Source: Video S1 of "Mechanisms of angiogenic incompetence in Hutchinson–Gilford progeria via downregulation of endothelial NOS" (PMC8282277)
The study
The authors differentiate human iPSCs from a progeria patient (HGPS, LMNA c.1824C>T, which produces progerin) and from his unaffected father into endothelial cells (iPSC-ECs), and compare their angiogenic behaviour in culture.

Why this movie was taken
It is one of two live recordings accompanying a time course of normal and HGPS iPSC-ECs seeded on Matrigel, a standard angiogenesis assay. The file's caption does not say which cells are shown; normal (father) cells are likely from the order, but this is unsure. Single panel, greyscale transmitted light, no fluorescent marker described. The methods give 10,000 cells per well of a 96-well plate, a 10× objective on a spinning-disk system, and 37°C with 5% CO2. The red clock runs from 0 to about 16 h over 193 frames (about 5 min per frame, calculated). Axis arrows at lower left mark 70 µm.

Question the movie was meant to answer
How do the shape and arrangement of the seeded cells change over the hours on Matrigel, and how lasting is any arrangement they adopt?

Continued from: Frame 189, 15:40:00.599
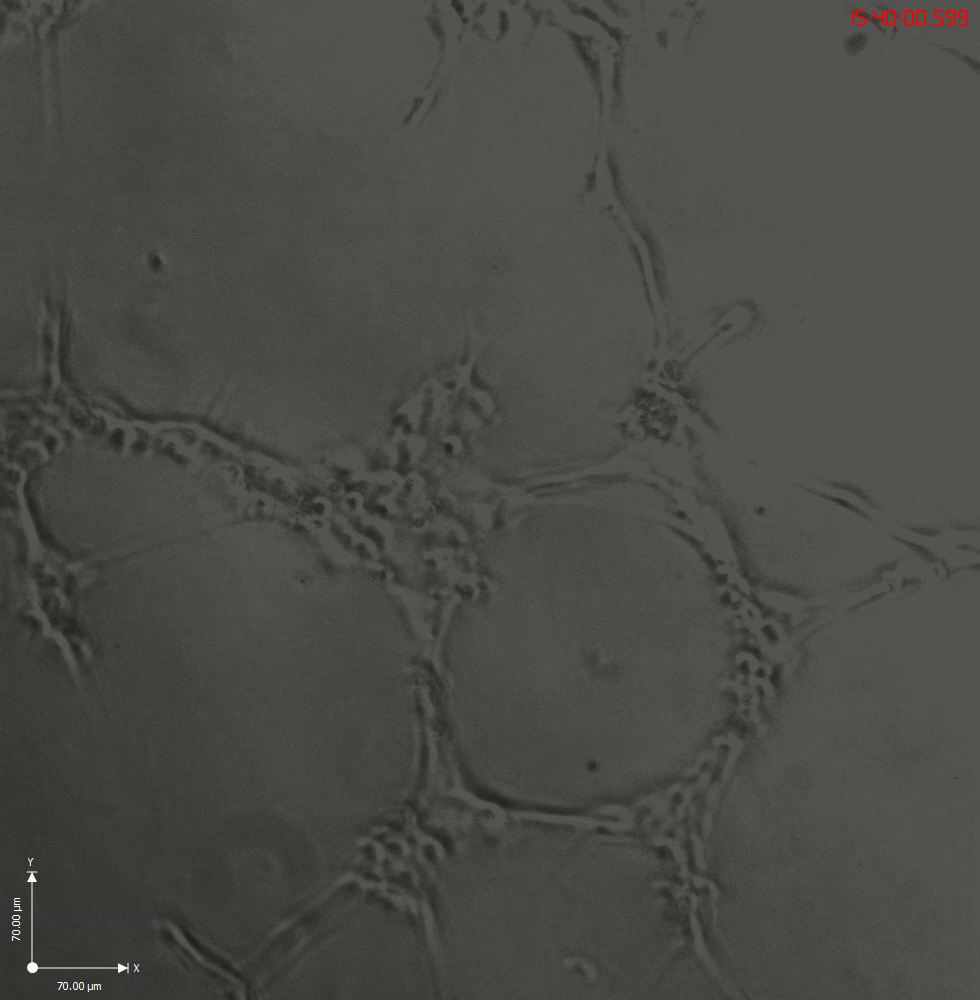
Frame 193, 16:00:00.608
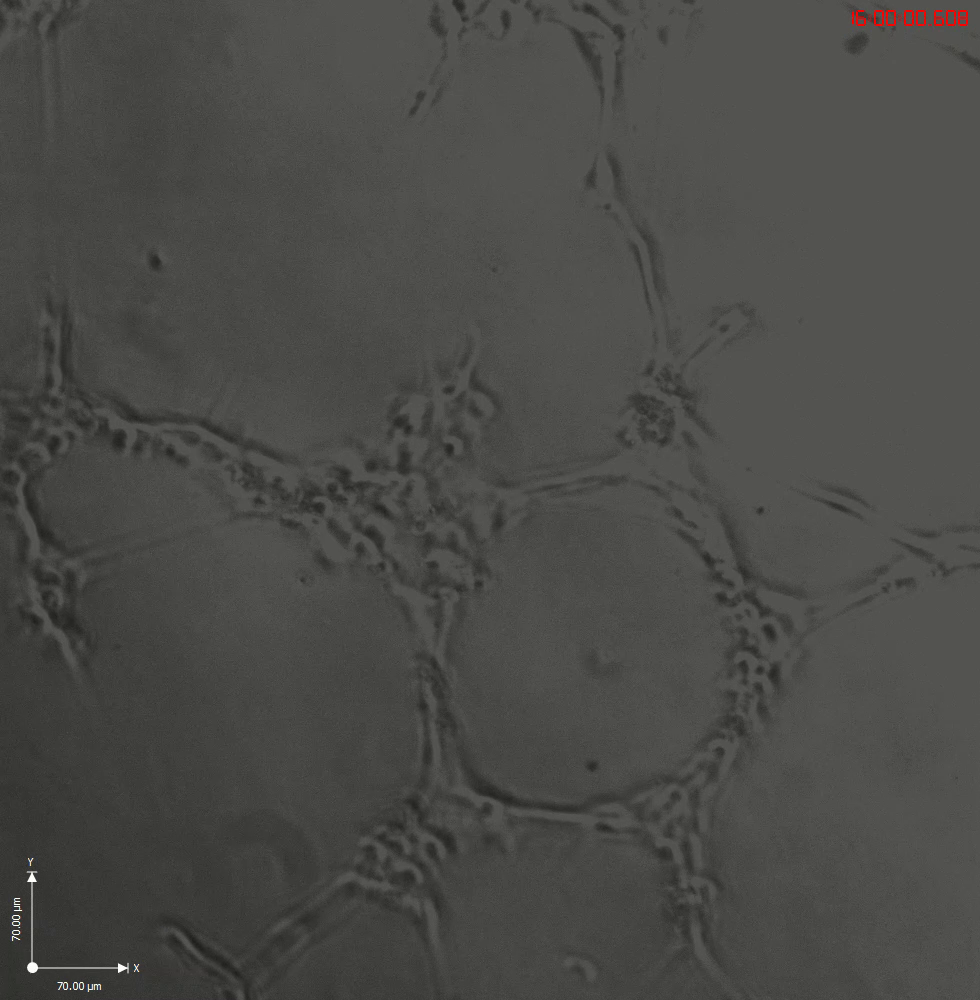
The endothelial cells keep their network essentially intact over these last 20 minutes, with only slow local tightening. The rounded mesh, about 200 µm across, keeps its outline, so traction and adhesion are probably close to balance around it. The lowest cells of the central group pack against the webbed neck and lose their separate outlines, while one cell at the group's upper edge keeps a short process out over bare gel, so not every cell has withdrawn its protrusions. The right node stays granular, its side branch remains blunt, and its lost thread to the outer spindle does not re-form, whereas the webbed link lower down holds.

Overall, the cells went from scattered and round to cords within about 4 h and a closed mesh by nearly 12 h, which lasted at least 4 h more while some sparse outer links were pruned and a few thin ones held. The recording ends before any collapse, so the network's full lifetime is unknown, and these unlabelled images cannot show whether the cords have lumens.

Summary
Endothelial cells on Matrigel organise themselves by adhering to the gel, extending processes, pulling and holding on to neighbours. Integrins, actomyosin and VE-cadherin are the likely machinery from other work, but none is labelled here; in one study endothelial cells pulled in Matrigel as networks formed, and on synthetic fibres networks failed when actomyosin was inhibited (PMC6327038). The cells began round and scattered as singles and clumps. By 1 h 40 min some clumps had spread or tightened. By 3 h 40 min many cells had elongated into branched cords, with clumps as nodes, and by 5 h 40 min to 7 h 40 min separate cords were joining up. At 9 h 40 min a thin cell was dividing a nearly enclosed mesh; its thread became the upper side of a compartment that appeared closed by about 11 h 40 min. Cells then packed into its sides and nodes and the thread thickened, while some sparse outer links thinned or broke. At 16 h the mesh persisted, slightly smaller, rounder and about 200 µm across. Probably traction reshaped the network while adhesion held it together.

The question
The cells change from round and dispersed (0 h) to elongated and linked in cords (3 h 40 min), then to a connected network (9 h 40 min) with a mesh that is closed by about 11 h 40 min and still present at 13 h 40 min and 16 h. The main cords last many hours and the closed mesh at least 4 h, although nodes compact and some peripheral links are lost. The movie therefore answers the shape and arrangement part clearly but durability only partly, because recording stops before collapse. In the companion recording, a large mesh outlined earlier has a clear gap in one side by about 11 h 40 min, still open at 18 h, so persistence differs between the two fields. With one field each and neither identity stated, this cannot show what progerin does.

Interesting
Several sparse links thin or break between 11 h 40 min and 16 h, including the far-left strand and the right node's thread to outer cells, while multicellular cords persist. But other thin links survive: one between the left cord and the edge strand holds from about 10 h to 16 h, and the mesh's upper thread thickens. Load, anchorage or reinforcement by added cells may decide which survive. I am fairly sure of the mixed pattern, less of the cause; laser cutting, blebbistatin and VE-cadherin imaging would test it.

Some cells stay round for hours, then join: one beside the right node elongates by 11 h 40 min, and another is drawn into the central group by 13 h 40 min, speeding up from about 20 to 30 µm per hour once a visible process reaches it. Its earlier movement could be gel pulling, an unseen process or crawling. I am fairly sure they join; beads in the gel and an actin reporter could separate these.

The right node becomes granular by 16 h, and small round bodies stud the cords. This could be packing, blebbing or early death, and I am unsure which. Membrane and caspase-3/7 reporters, with longer recording, would distinguish these and show whether such nodes precede collapse.

